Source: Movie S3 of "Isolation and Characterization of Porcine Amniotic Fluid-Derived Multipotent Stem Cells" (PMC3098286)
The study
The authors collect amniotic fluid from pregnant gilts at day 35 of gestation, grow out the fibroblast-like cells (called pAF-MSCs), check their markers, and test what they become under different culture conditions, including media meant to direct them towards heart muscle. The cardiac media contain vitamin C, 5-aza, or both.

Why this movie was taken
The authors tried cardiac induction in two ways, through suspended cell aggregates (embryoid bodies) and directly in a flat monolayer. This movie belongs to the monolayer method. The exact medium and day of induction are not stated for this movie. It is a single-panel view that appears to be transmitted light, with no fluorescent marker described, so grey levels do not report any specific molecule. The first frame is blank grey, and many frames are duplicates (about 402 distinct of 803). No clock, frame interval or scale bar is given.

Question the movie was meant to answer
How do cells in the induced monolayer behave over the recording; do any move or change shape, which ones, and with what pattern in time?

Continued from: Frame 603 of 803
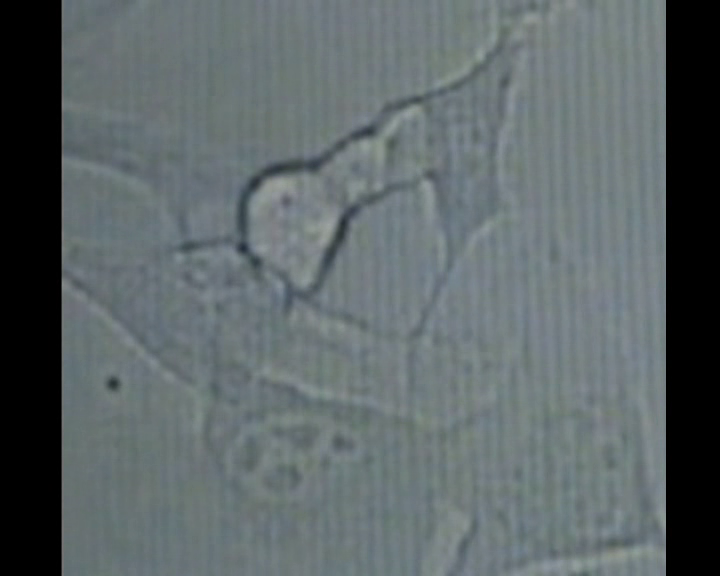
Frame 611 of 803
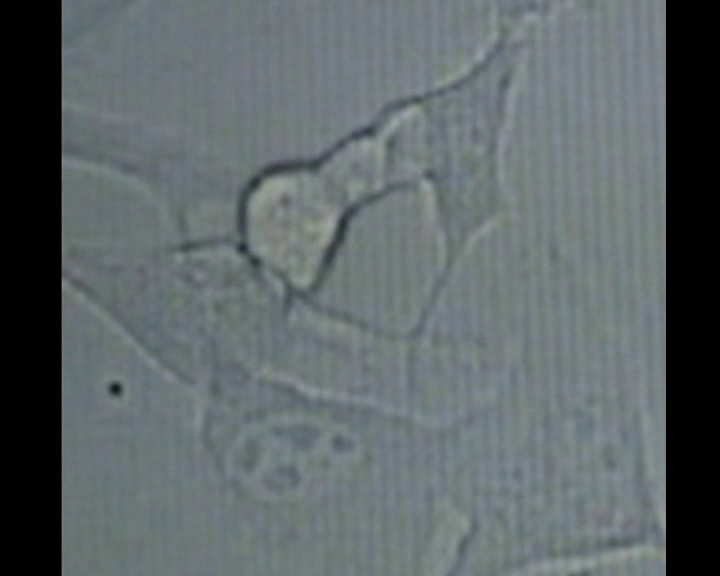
The thick cell stays in its leaned posture without a beat. Its rounded end, neck lobes and sheet corners keep their spacing, and the strand and spotted nucleus in the flat layer do not shift, so no pulse of force is visible in the cell or its surroundings. The loose particle drifts a little farther in small steps, but the cells do not follow, which fits Brownian motion or weak flow acting on an unattached object.

The neighbour's upper edge now reads as an almost unbroken line from the rounded tip to the fork and faintly beyond. As the dark spot inside the rounded end softens meanwhile, a small rise in focus probably explains both, rather than growth of the process. The fork's attachment point does not move. One dark speck beyond the sheet also keeps its place throughout, so my suggestion of jostling organelles there gains no support.

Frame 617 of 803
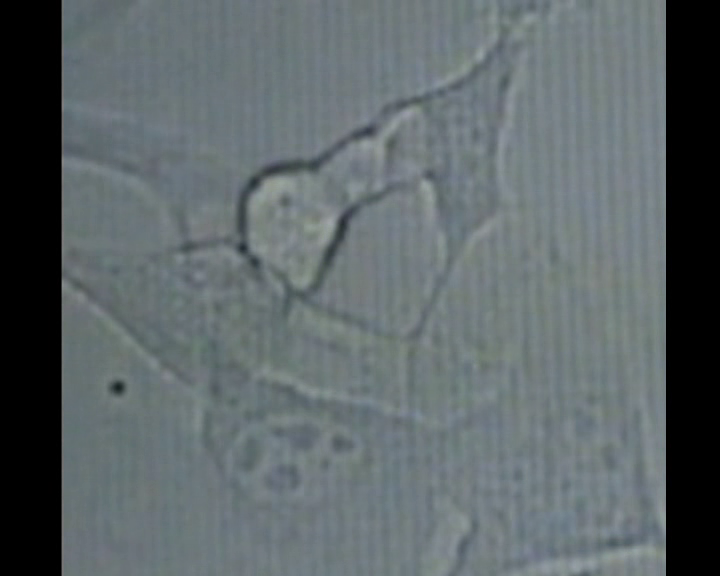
The thick cell keeps its leaned posture and does not beat. Its rounded end, neck lobes and sheet corners hold their places, and the dark internal spot stays at the same distance from the outer wall, so the lobe neither shortens nor squeezes its contents. The slender process still meets the neighbour at the same point and angle, which again argues against a pulse of force crossing that contact, at least one larger than the picture's grain.

The neighbour's upper edge loses its faint continuation beyond the fork, while the internal spot and the nucleolus-like spots in the flat cell become slightly clearer. That combination supports a small fall in focus, so neither the earlier apparent extension nor its present fading need be growth or retraction. The loose particle shifts only slightly, and no cell follows it. This adds to the quiet stretch without showing further progress in the slow lean.

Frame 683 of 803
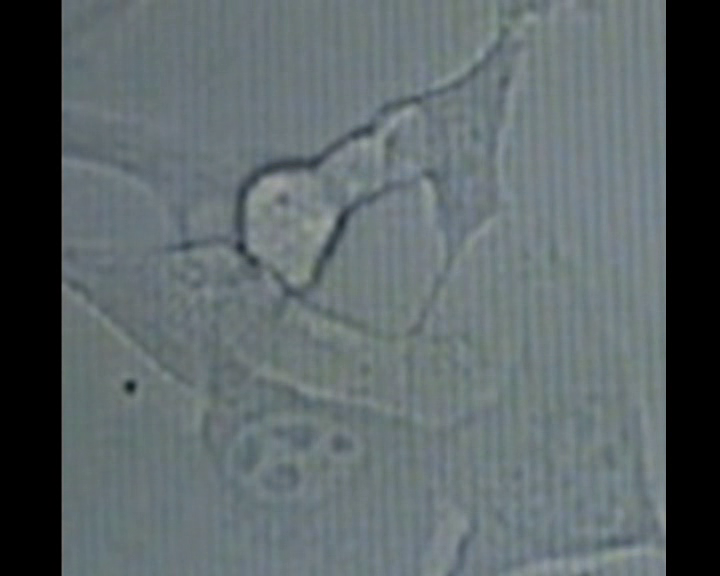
The thick cell has leaned a little farther from its sheet, still without beating. Its outer wall and dark internal spot have moved together by about as much as in earlier steps, while the sheet's corners and the flat cell's spotted nucleus nearly keep their places. The offset grows smoothly and does not reverse, which fits slow adjustment of position, tension or adhesion rather than muscle shortening.

The neighbour beneath again shifts with it. Its inclusion keeps pace with the rounded end and its far border advances slightly, so the two still move as a pair. The strand's dark part now reaches farther along the neighbour's border; the movement may be raising more of that edge from the dish, but focus could contribute. The peg beside the tip slants, then fades, which suits a small fold changing under tension or leaving focus.

The loose particle lies nearer the thick cell, opposite to the lean, and wanders out and back. No cell follows, so this is probably Brownian motion or weak flow, not a beat.

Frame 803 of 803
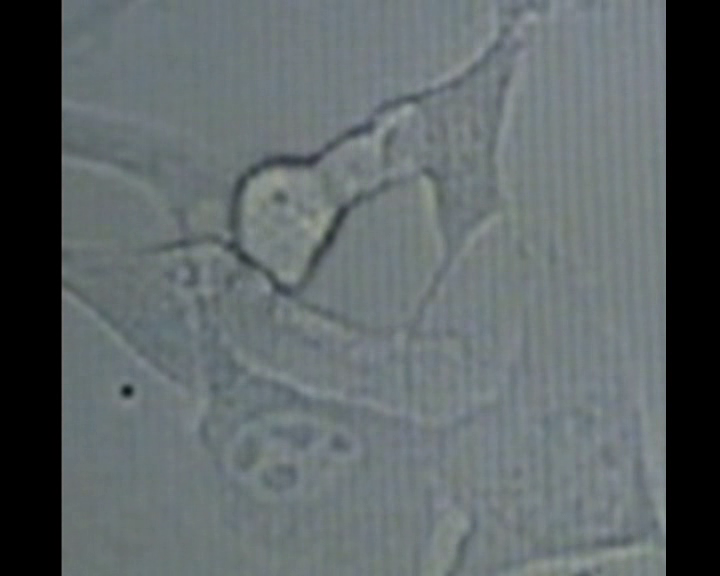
The thick cell ends the recording still leaning away from its sheet, without a visible beat. Its outer wall, tip and dark internal spot have moved slightly farther the same way, while the sheet's corners and the flat cell's spotted nucleus nearly stay put. Displacement falls off along the neck towards the sheet, so the neck is pivoting and stretching on that anchor. The bright sliver along the rounded end's lower flank has almost closed, which suggests that the thick cell's wall and the neighbour's raised border now meet more closely.

The rim repeatedly weakens and returns while outlines hold their places and all cells change together, so these irregular episodes are refocusing, not contraction. A second dark spot appears low in the rounded end as the upper one softens, suggesting dense bodies at two heights, perhaps nucleoli or vesicles. In the lower planes the neighbour's outermost bead lies closer to the fork than ever, less than half as far beyond it as at frame 41, while its opposite border has advanced outward. The neighbour is therefore drawing in its tail as it shifts.

These views support slow, one-way movement and remodelling, but neither establish a cardiac response nor exclude a twitch too brief or too weak for this recording.

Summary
The culture is a monolayer of mesenchymal stem-like cells in which adhesions hold thin cells to the dish while actin-myosin tension probably shapes them. One thick, lobed cell, provisionally a single cell, rests its rounded end partly over a triangular neighbour and anchors a spread sheet farther along. From its first clear view (frame 11) to frame 803, this rounded end moves away from the sheet by roughly a quarter to a third of its width, in one smooth, continuous course, slightly faster early. The neighbour's dark inclusion keeps pace with it. The largest movement is in the neighbour's tail: the outermost bead of its process is drawn in by about one rounded-end width, lying closer to the fork at frames 41, 125, 211, 317, 401, 579, 705 and 791 in similar low planes, with no net progress only over short stretches such as 401 to 429. The neighbour's opposite border advances by about a tenth of that width. The flat cell's spotted nucleus moves far less, so whole-field drift does not explain this, although a small shared drift may be present. The loose particle wanders first along with the shift and later against it, so flow does not drive it. Brief changes in rim contrast, as at frames 41, 211 and 401, affect all cells and are refocusing.

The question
The movie answers partly. The thick cell and its underlying neighbour clearly move: the rounded end shifts and its neck lengthens by roughly a tenth, while the neighbour's inclusion, far border and tail end shift the same way (compare frames 41, 401, 705 and 791). The spread sheet is comparatively still, and the flat cell with the spotted nucleus moves little. The pattern is slow, continuous and one-way. Outside the refocusing episodes, the rounded end never departs from its smooth path by as much as one hundredth of its width and then recovers, and its neck shows nothing larger; in the companion movie of a fast-beating cell mass, one margin jumps and recovers repeatedly by about that fraction of the mass. The refocusing episodes are irregular and cannot be read as beats. This resembles crawling and remodelling. Twitches shorter than the unknown frame interval, smaller than this limit or hidden by refocusing cannot be excluded, and cardiac identity is not tested.

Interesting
First, the rounded end and the neighbour beneath shift together, with the neighbour's front border advancing and its tail withdrawing. The neighbour may tow the thick cell as it crawls, instead of the thick cell leaning by its own tension, as I favoured. I am confident of the shared movement, less of its cause. Cutting the contact by laser, or tracking labelled membranes with traction microscopy, would test this.

Second, the neighbour's beaded process shortens at a fairly steady pace. Migrating fibroblasts are described as retracting a narrow trailing edge irregularly and abruptly [PMC10881163], so this smoother withdrawal is notable, although without a frame interval it may only be a short piece of that cycle. I am confident that its end moved, but not of what the beads are; they could be organelles, varicosities or residue on retraction fibres. Focal stacks with membrane and mitochondrial dyes, with and without myosin inhibition, would help.

Third, the flat cell's probable nucleus keeps several large spots throughout. If these are nucleoli, they could reflect active ribosome production or, speculatively, altered chromatin after 5-aza, which these cells may not have received. Confidence is moderate for nucleoli and low for the cause. DNA and fibrillarin staining in treated and untreated cultures would test it.

